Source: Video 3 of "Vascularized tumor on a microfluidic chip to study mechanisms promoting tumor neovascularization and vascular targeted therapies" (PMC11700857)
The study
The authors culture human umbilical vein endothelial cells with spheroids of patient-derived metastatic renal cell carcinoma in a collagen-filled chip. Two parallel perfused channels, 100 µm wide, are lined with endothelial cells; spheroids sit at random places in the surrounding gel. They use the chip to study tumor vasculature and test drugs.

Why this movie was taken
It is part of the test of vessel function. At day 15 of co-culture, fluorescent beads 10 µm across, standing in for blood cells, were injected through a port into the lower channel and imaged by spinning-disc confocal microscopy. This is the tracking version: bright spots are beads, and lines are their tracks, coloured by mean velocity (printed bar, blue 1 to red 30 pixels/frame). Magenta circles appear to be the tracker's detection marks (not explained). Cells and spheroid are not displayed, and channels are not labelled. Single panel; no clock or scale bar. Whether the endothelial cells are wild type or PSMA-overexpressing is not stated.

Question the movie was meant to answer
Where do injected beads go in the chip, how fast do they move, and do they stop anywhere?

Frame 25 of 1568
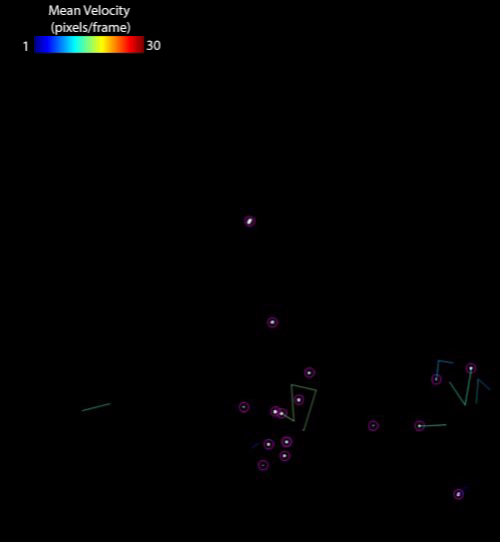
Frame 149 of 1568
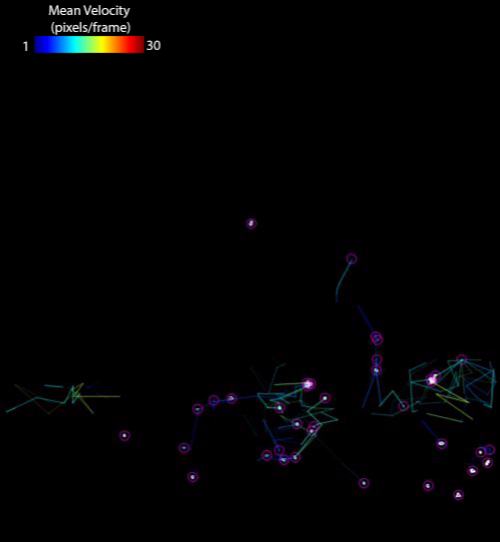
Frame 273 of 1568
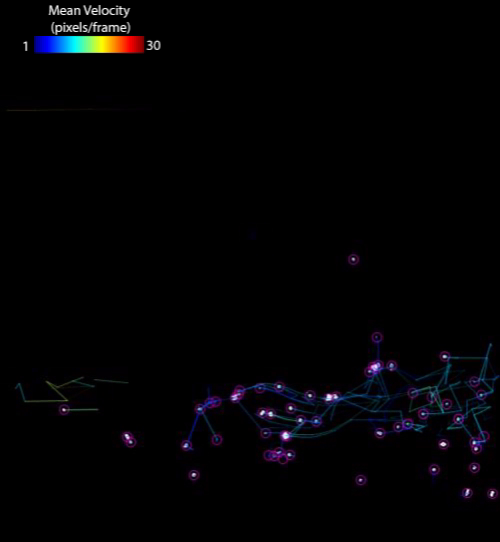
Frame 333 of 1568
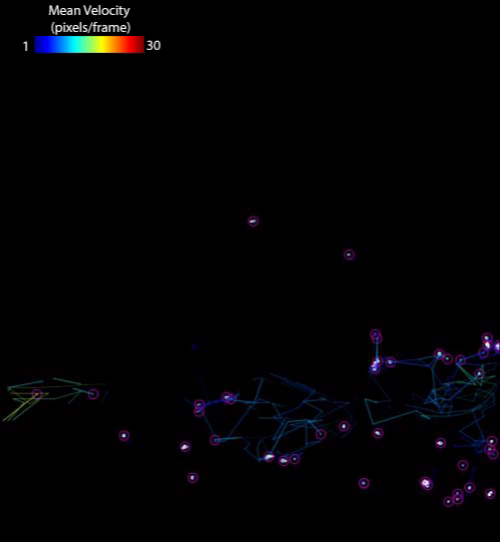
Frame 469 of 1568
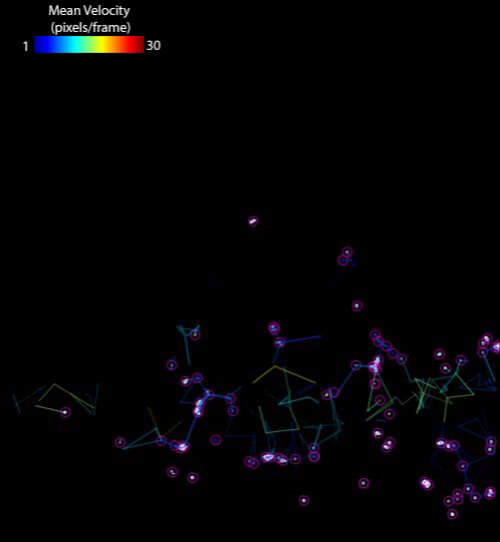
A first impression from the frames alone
One bead deep in the spheroid follows the pressure cycle while its close neighbour stays still. In the frames, a bead at the spheroid's far edge repeatedly drifts toward the injected channel and dims or is lost (about frames 201-289, 553-597, 861-905, 1073-1081, 1257, 1389, 1565). It is back near its starting place and sharper after pulses (333, 609, 949, 1109, 1301, 1413). Each excursion is a few display pixels, roughly 20-35 µm by the notes' scale, larger than the shifts of beads beside the channel. From about frame 641 a second held bead nearby barely moves, and the shoulder cluster stays put. If the gel or spheroid were simply stretching, close neighbours at similar depth should move together. My inference is that this bead sits in its own compliant, fluid-filled lumen or cleft that communicates with the injected channel, and so acts as a pressure gauge inside or on the tumour. Pressure would then reach most of the way across the spheroid even though no bead is seen crossing it. It may not be the same bead throughout, and the dimming suggests movement in depth too.

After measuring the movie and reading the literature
Beads shuttle beside a strand in a tumour
In one lab-grown kidney tumour, one or two small beads slid back and forth beside a strand of blood-vessel cells, roughly in step with pushes of fluid, while beads held nearby moved a few micrometres in the same rhythm.

What cannot be tested comes first. There is one recording, no z-stack, no pressure record, and the tissue image is a frozen still. Whether the bead sits in a vessel, a cleft or a groove, and what drives it, is therefore inferred.

The first reader saw a bead at the far edge of the spheroid follow the injection cycle while its neighbours stayed still. The raw movie shows the same bead motion once time is rescaled (r=0.95). The bead swings about 29 µm between two preferred places and returns 10 times. At pulses identified from another bead, it steps further than its nearest neighbour in 8 of 8, and clearly further than the shoulder cluster in 7 of 8.

Half of the contrast is wrong. The neighbour moves about 5 µm in phase and the shoulder about 11 µm. All 10 windows above the channel, about seven distinct beads, move up at pulses; 7 of 9 below it on the left move down, but only 3 of 11 on the right do. Local stretching with the pulses is likely; a uniform outward breathing of the gel is not shown.

The link to pulses is also looser than claimed: 6 of 10 returns fall within one kept frame of a detected pulse. Two spots share the site at raw 415 and 952-967, so 'one bead throughout' is unsafe and some jumps may be switches between beads.

The best evidence for free movement is a single event that the stills missed. Over raw 181-253 a spot glides about 125 µm towards the injected channel, fading to a few grey levels; a bright bead is back by raw 262. The faint end is weak evidence, because compression leaves residue there. The path ends near the end of the red strand but runs 16-30 µm to one side of it midway, which speaks against the bead being inside the labelled strand, though the label is patchy.

My reading is that one or two beads move freely in a bead-wide space, on top of shared elastic motion (0.68). Switching between beads (0.17) and stretching alone (0.10) remain possible. 'Pressure gauge' is not supported.

The paper marks this site in Figs 3B and S9 and writes of beads entering vessels and lodging. The passages read do not describe reversal. The nearest other paper opened, PMC10873332, tracks beads through organoid vessels, with through-flow in the passages read. What is left as new is modest: in this one spheroid, a bead at the far edge shows that a bead can get there, not that fluid flows through.

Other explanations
1. Different beads appearing alternately as tissue moves through the focal plane. For: two spots at raw 415 and 952-967, large dimming. Against: continuous single-spot travel at raw 181-229 and 598-622. 0.17 as the main cause of the later cycles.
2. Elastic stretching alone. For: all 10 windows above the channel (about 7 distinct beads) move up at pulses and 7 of 9 below it at x<700 move down. Against: bead 11.3 px versus at most 5.4 px elsewhere; the glide. A steep local strain was not fitted and is not excluded for the small cycles. 0.10 as the whole cause.
The outward pattern itself is incomplete: the x<700 cut was chosen after seeing the data. Below the channel at x>700 only 3 of 11 windows move down, and 8 of 11 move slightly up.
3. Stage drift or codec artefact. Opposite bead shifts above and below the channel rule out pure drift; codec residue exists. 0.05.
Within the main explanation: surface groove, cleft or gel-glass gap about 0.6; endothelial-lined lumen about 0.4. Not separable here.

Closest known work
Nearest: PMC11700857, the source (opened): same beads and site, shown as static arrows and tracks and read as patency or lodging. Left as new: the reversing motion, its phase and its size relative to held beads.
PMC10873332 (opened at keyword passages): 1 µm beads perfused through vascularised spheroids and organoids, with individual beads tracked. Same: beads inside organoid vessels. Different: the passages read describe through-flow, not to-and-fro motion of a retained bead.
PMC7677310 (opened by keyword, no matching passage): tumour spheroid beside a perfused HUVEC vessel; no comparison possible.
Established knowledge, not tested here: soft gel channels dilate under pressure, and fluid in a compliant dead-end branch moves to and fro.

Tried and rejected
Brightfield tissue tracking: zero shift in all 12 patches because the background is a held still. Frame change in the lower channel as a pulse marker: noisy, so pulses were taken from another held bead. Looking for the transit in the tracking movie: no track drawn between disappearance and return. Windows on beads (677) and (688): no usable late data. Searches on vessel compliance, flow reversal and trapped particles: nothing closer among the results.

